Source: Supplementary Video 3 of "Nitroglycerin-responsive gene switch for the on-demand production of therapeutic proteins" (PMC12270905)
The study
The authors engineer cultured human cells (mainly HEK-293) with soluble guanylate cyclase and protein kinase G1, intended to link nitric oxide to a synthetic CRE promoter driving a chosen gene, and test how this gene switch behaves.

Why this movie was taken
It belongs to a set of four live recordings of onset kinetics, in which the CRE promoter drives TurboGFP and cells receive either the nitric oxide donor DETA NONOate or DMSO vehicle. This is the control channel of the DMSO-treated cells: red shows iRFP670, a far-red fluorescent protein. In the stable-line plasmids iRFP670 is carried with the cyclase genes under a separate SV40 promoter, not the CRE promoter. TurboGFP is not shown here. The exact line is not stated for this movie; HEK-293-derived cells are likely. Single panel, inverted fluorescence microscope, 10x objective; 22 frames, printed clock 0 to 42 h (about 2 h per frame). Scale bar 100 µm.

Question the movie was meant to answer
How do the control iRFP670 signal and the cells carrying it behave over time without the nitric oxide donor?

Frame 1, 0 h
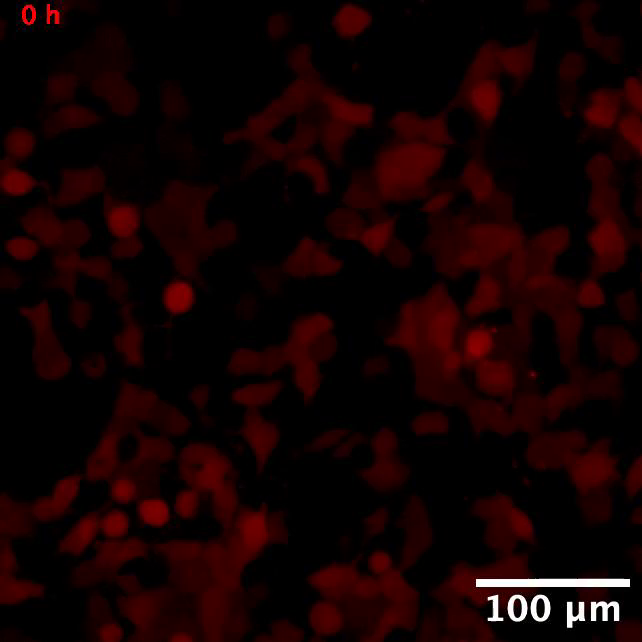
These human cells, probably an HEK-293-derived line, carry a switch meant to sense nitric oxide. In known biochemistry, nitric oxide binds the heme of soluble guanylate cyclase, the enzyme makes cGMP, and cGMP activates protein kinase G1. Here the kinase is intended to drive the CRE promoter, probably by phosphorylating CREB-family factors. iRFP670 sits outside that chain: if these cells carry the stable-line plasmids, SV40 drives it alongside the cyclase genes, so it marks engineered cells rather than switch activity. Its brightness also depends on biliverdin, which cells make from heme. With only DMSO given, the recording tests how the cells and this marker behave without the donor; CRE output is not visible here.

At 0 h the cells already express iRFP670, as expected from a promoter that needs no inducer. Most are attached and spread, forming angular or elongated shapes in loose islands, and the marker fills them diffusely, as a soluble protein would. Brightness varies from cell to cell, probably reflecting expression level and cell thickness. The compact round cells, including a cluster in the close-up, are among the brightest; they may be dividing, loosely attached or dying, and one frame cannot decide. Dark gaps may be bare substrate or cells with little iRFP670, so the layer could still have room to grow.

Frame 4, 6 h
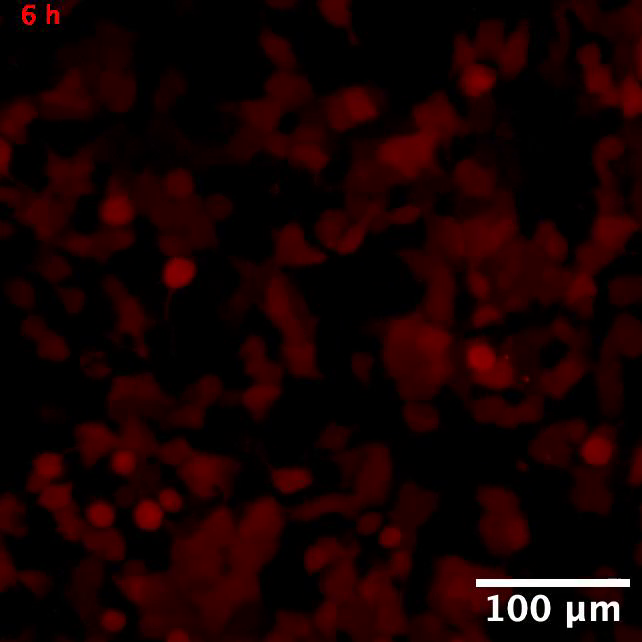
The cells spend these six hours reshaping and crawling, and iRFP670-filled cytoplasm comes to cover more of the field, from about 34% to 39%. The summed signal rises by about 17% while the brightest round cells hardly brighten, so the gain is mainly covered area, through spreading, added cells or dim cells becoming visible. Cells extend, retract and exchange neighbours between frames, so the bare-looking gaps shift without closing; this is probably actin-driven movement on changing adhesions.

Several bright round cells, including members of the lower-left cluster, stay round in every frame. Mitosis lasts about an hour in HeLa cells [PMC3180452], so division now looks unlikely for them; weak attachment or arrest is more plausible, and they show no fragmentation. One isolated round cell moves roughly 10 µm relative to the layer, trailing a thin iRFP670-filled tail, which may be a retraction fibre or a tether to the substrate.

Toward the right edge, a spread cell gradually rounds up and brightens. Its iRFP670 is probably being gathered into a thicker body, so local brightening need not mean more expression.

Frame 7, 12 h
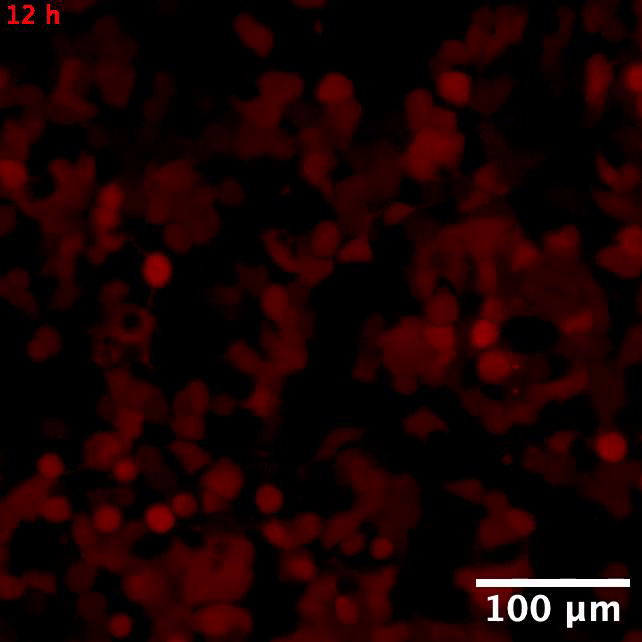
The culture keeps rearranging and covers slightly more of the field, about 41% by 12 h, while spread cells retract and regroup and the central bare-looking gap stays open. The summed iRFP670 signal climbs by about another 9%. The tethered round cell also brightens by several per cent without changing size, so some marker is probably accumulating within cells, although lamp or camera drift could add to this.

The cell that rounded near the right edge is still round six hours later, too long for ordinary mitosis, so arrest or weakened adhesion is more likely. An angular cell beside the lower-left cluster also rounds up by 10 h and stays round at 12 h. Rounding is not always terminal: a bright round cell in the upper left becomes knobbly between 8 and 10 h and is a two-lobed body by 12 h. It may have divided, blebbed or simply respread against a neighbour.

The tethered cell drifts a little farther with its tail still attached, so the tail is not a left-behind fragment. Below it, beside a small pitted round body, iRFP670-filled cytoplasm now surrounds a dark hole roughly 12 µm wide, possibly a vacuole, an enclosed unlabelled cell or a gap between cells.

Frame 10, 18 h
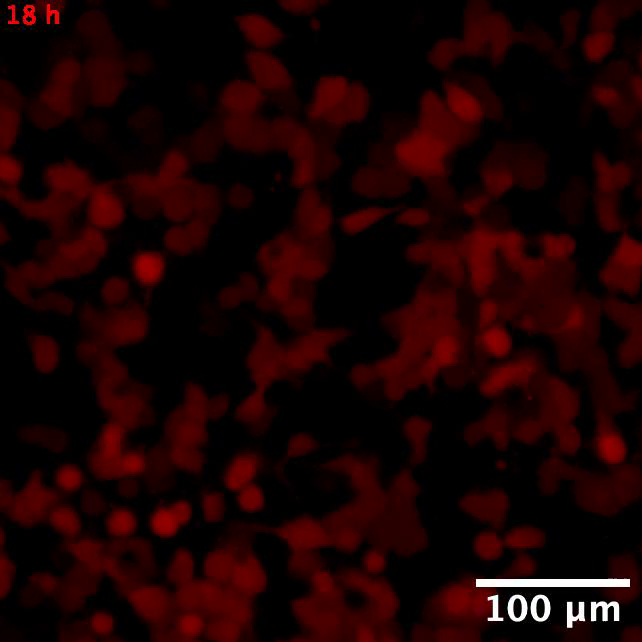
The cells slowly extend over the substrate: iRFP670-filled cytoplasm covers about 44% of the field by 18 h and the summed signal rises by about 11%. Between 12 and 16 h, neighbours right of centre spread into a gap about 35 µm wide. At 16 h an arm from the central strand nearly bridges the lower end of the larger central gap, then pulls back to a pointed protrusion by 18 h, so contacts here are tentative. The dark hole in the left-hand cytoplasm becomes two at 14 h and is gone by 16 h, which fits transient vacuoles or shifting gaps better than a lasting enclosed cell.

Near the bottom of the field, an elongated cell rounds into a bright sphere about 23 µm wide at 14 h and by 16 h is gone, with smaller oval bodies in its place. Such brief rounding fits mitosis, though crowding hides the daughters. In the lower left, a spread cell rounds up by 14 h and meets a round neighbour, so that bright pair arose by contact. The two-lobed body in the upper left becomes one round cell from 14 h onward, weakening the earlier division reading.

The tethered cell has stopped drifting away. It brightens again at constant size, which favours some iRFP670 accumulation over compaction alone.

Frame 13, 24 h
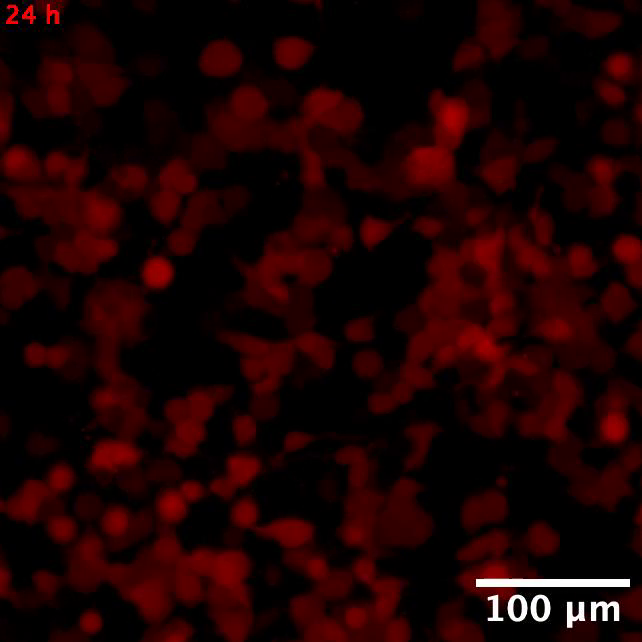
Many cells now shift toward compact shapes, so retraction outweighs spreading in several places. Two spindle-shaped cells near the top become smooth and rounded by 24 h, and a lower-central cell pulls in its long process, becoming a brighter teardrop. Stronger actomyosin contraction or weaker adhesion could explain this; HEK-293 cells are known to attach loosely. The central gap stays open, with two compact cells now at its lower edge.

Near the left edge, a small oval body at 18 h is two-lobed by 20 h and forms two rounder joined bodies by 24 h. It had also looked two-lobed at 14 h, so a touching pair turning relative to each other is as likely as division. Two cells in the lower-left cluster contract into a ragged clump with faint specks nearby, possibly blebbing; death is not established. The right-edge round cell persists, while the formerly tethered cell has lost its visible lower tail by 22 h, probably by release or retraction.

The summed iRFP670 signal rises by about 7%, and bright compact bodies become more common, while the isolated round cell stays level and covered area grows little. Over these hours compaction probably accounts for much of the brightening.

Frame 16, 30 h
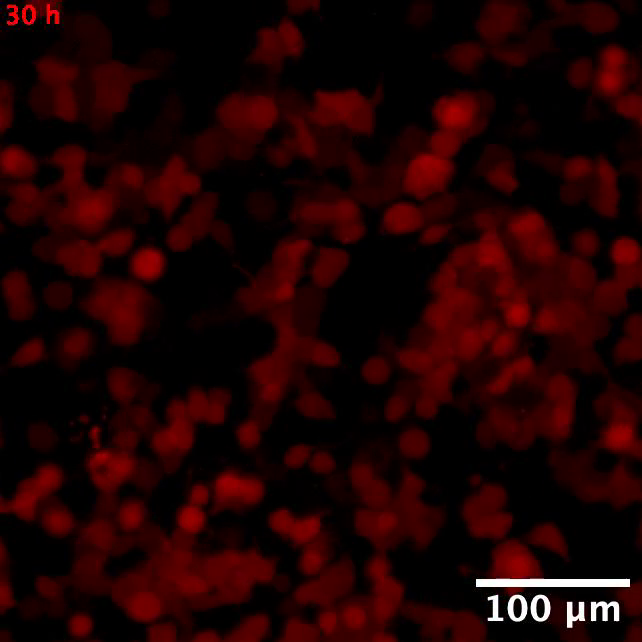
Some of these cells probably divide while at least one is probably dying, so the culture is turning over without the donor. The lower-central teardrop rounds up to about 21 µm by 26 h, lengthens into two lobes by 28 h and becomes two smaller joined bodies by 30 h. That order fits mitotic rounding and cytokinesis, with iRFP670 shared by both daughters; 2 h sampling leaves a neighbour's arrival possible. Near the top, one of the two rounded cells is replaced by two joined bodies at 26 h, in open space with no other neighbour close by, so it too probably divided. By 28 h the other rounded cell is no longer distinct and an angular mass lies beside one round body. That patch holds roughly 30% less iRFP670 than at 26 h, so one cell may have respread while another detached or moved away.

The ragged lower-left clump sheds a growing scatter of iRFP670-bearing fragments from 26 h, and a dark hole lies within it by 28 h. This strengthens the blebbing reading and probably marks apoptosis or another lytic death; without a death marker the route is unknown. The two joined bodies near the left edge separate.

The central gap stays open. Field-wide iRFP670 rises by about 9%, although the isolated round cell stays level.

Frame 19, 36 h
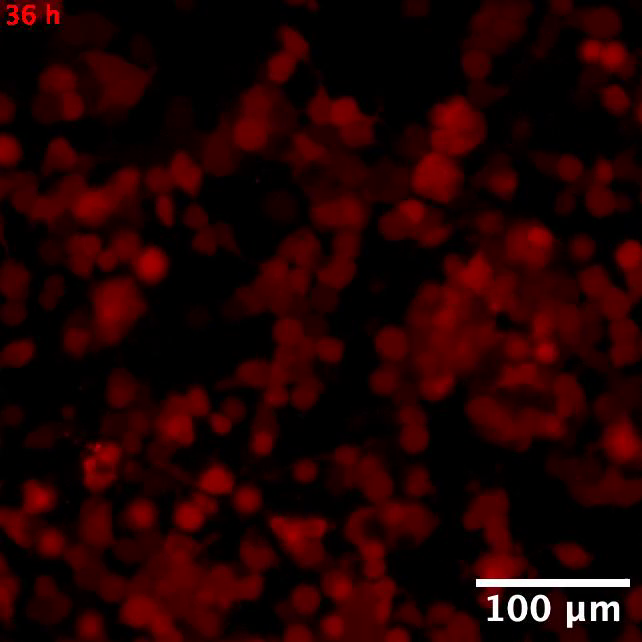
The cells now narrow the central gap, from roughly 65 to 45 µm across, after leaving it largely open for 30 h. Cells from the right-hand island advance into it while the central strand broadens and breaks up into compact, bead-like bodies. Movement and probably some added cells contribute, though rounding alone can make borders, and so cell number, easier to see. Elsewhere in that island, cells draw into a ring around a dark slit, so local packing still opens some spaces as it closes others.

The bright two-lobed body in the lower left resolves into two cells by 32 h. These were already separate at 28 h and only touching at 30 h, so this is contact and release, not division. The probable daughters of the lower-central division lose their rounded outlines and become angular by 36 h, as cells do when they respread after mitosis.

The ragged clump stays compact and pitted while its scatter of fragments thins. It retains iRFP670, a soluble protein that should leak out after full rupture, which favours apoptosis over lysis or indicates that part of the clump survives. Field-wide iRFP670 rises only slightly, by about 4%, and the isolated round cell brightens again.

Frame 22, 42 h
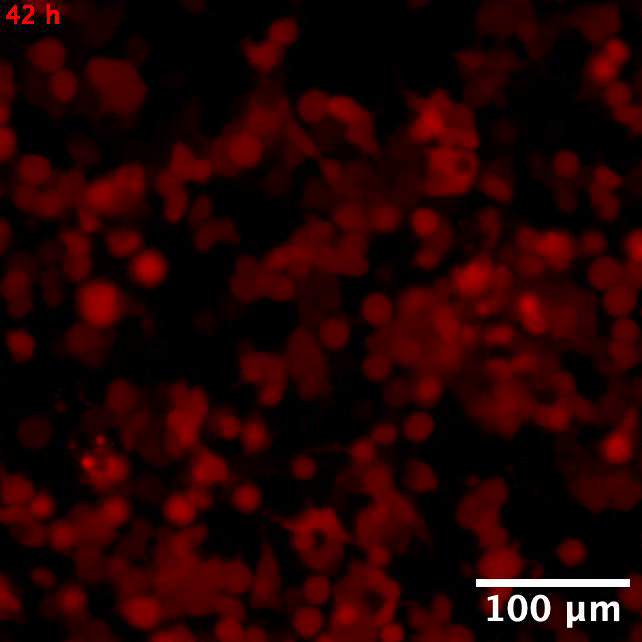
The cells move into the central gap, which shrinks from roughly 45 µm to 15–40 µm across by 42 h as mostly round cells appear in it beside the right-hand island. Gaps remain elsewhere: iRFP670-filled cells cover about half the field, so the visible layer is not confluent. Meanwhile the central strand comes apart: its lowest cell loses its elongated shape and stands free as a rounded body by 38 h, and the strand above it divides into separate groups by 42 h. Contraction on weak adhesions probably drives this. A broad cell near the left edge likewise becomes a compact, brighter body, mostly after 40 h.

Spreading continues too. The two large rounded bodies in the upper right turn angular, and one gains a dark hole about 10 µm wide; the lower-central group containing the probable daughters curls around a dark hole. Vacuoles, unlabelled cells or gaps could each explain these holes. The slit in the right-hand island largely closes.

The ragged clump again has fragments scattered around it, so its thinning at 36 h did not end fragmentation.

With DMSO alone, the summed iRFP670 signal rises by about another 7% and stands about 85% above its 0 h level. The marker therefore needs no donor, but it is not a constant baseline, and this channel cannot show whether CRE stayed silent.

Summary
These engineered human cells are meant to turn nitric oxide into cGMP through soluble guanylate cyclase, then into CRE-driven transcription through protein kinase G1. iRFP670, probably SV40-driven, lies outside that chain and marks the cells. With DMSO alone, they express it from 0 h, and its summed signal rises steadily to about 85% above the start by 42 h. Visible cells spread from about 34% to 50% of the field. Early on, spread cells crawl and exchange neighbours, while some round up for many hours (6–12 h). Retraction dominates in several places by 24 h. A cell near the top becomes two bodies by 26 h and a lower-central cell rounds, elongates and becomes two between 26 and 30 h, both probably dividing; an earlier candidate rounds briefly at 14 h. A lower-left clump sheds fragments from 26 h, probably dying. The central gap stays open to about 32 h, then shrinks to 15–40 µm by 42 h, but the visible layer never becomes confluent.

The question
The movie answers it partly. Without donor, iRFP670 is on at 0 h and rises in every interval, so neither its expression nor its increase requires added nitric oxide. Part of the rise is greater covered area. Part is brightening within cells: three round cells of nearly constant size gain about 25–30%, which compaction cannot explain; protein accumulation, greater biliverdin supply or lamp and camera drift could. Compaction probably adds most from 18 to 30 h, when bright bodies multiply but the isolated round cell stays level. In the companion donor recording iRFP670 also rises, about 2.4-fold from a denser start, so a donor effect on the marker cannot be excluded. Rounding, probable division and probable death here need no donor. This channel cannot report CRE, but the companion TurboGFP recording of DMSO cells is dark until about 38 h and then shows only a few very faint cells, whereas donor-treated cells show TurboGFP from about 14 h.

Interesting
1. One isolated round cell left of centre stays round from 0 to 42 h, far longer than mitosis, holding a width of 19–21 µm while brightening by about 30%. It could be arrested, polyploid or poorly attached yet intact and still making iRFP670. I am confident about its persistence and unsure of the cause. DNA dye, phospho-histone H3 and replating on stronger matrix would test this.

2. The lower-left clump keeps iRFP670 while shedding fragments from 26 to 42 h. This favours apoptotic blebbing over full rupture, or a dying cell attached to living neighbours; confidence is moderate. Annexin V, a caspase-3/7 reporter and propidium iodide with faster imaging would separate these.

3. Bright, compact bodies become about five times as common between 0 and 42 h at one fixed brightness cut, while all detectable bodies rise by only about a quarter. Compaction and a general gain in iRFP670 per cell probably both contribute, with moderate confidence. Confocal volumes would give total iRFP670 per cell, a stable reference dye would expose instrument drift, and ROCK inhibition or stronger matrix would test contraction and adhesion.

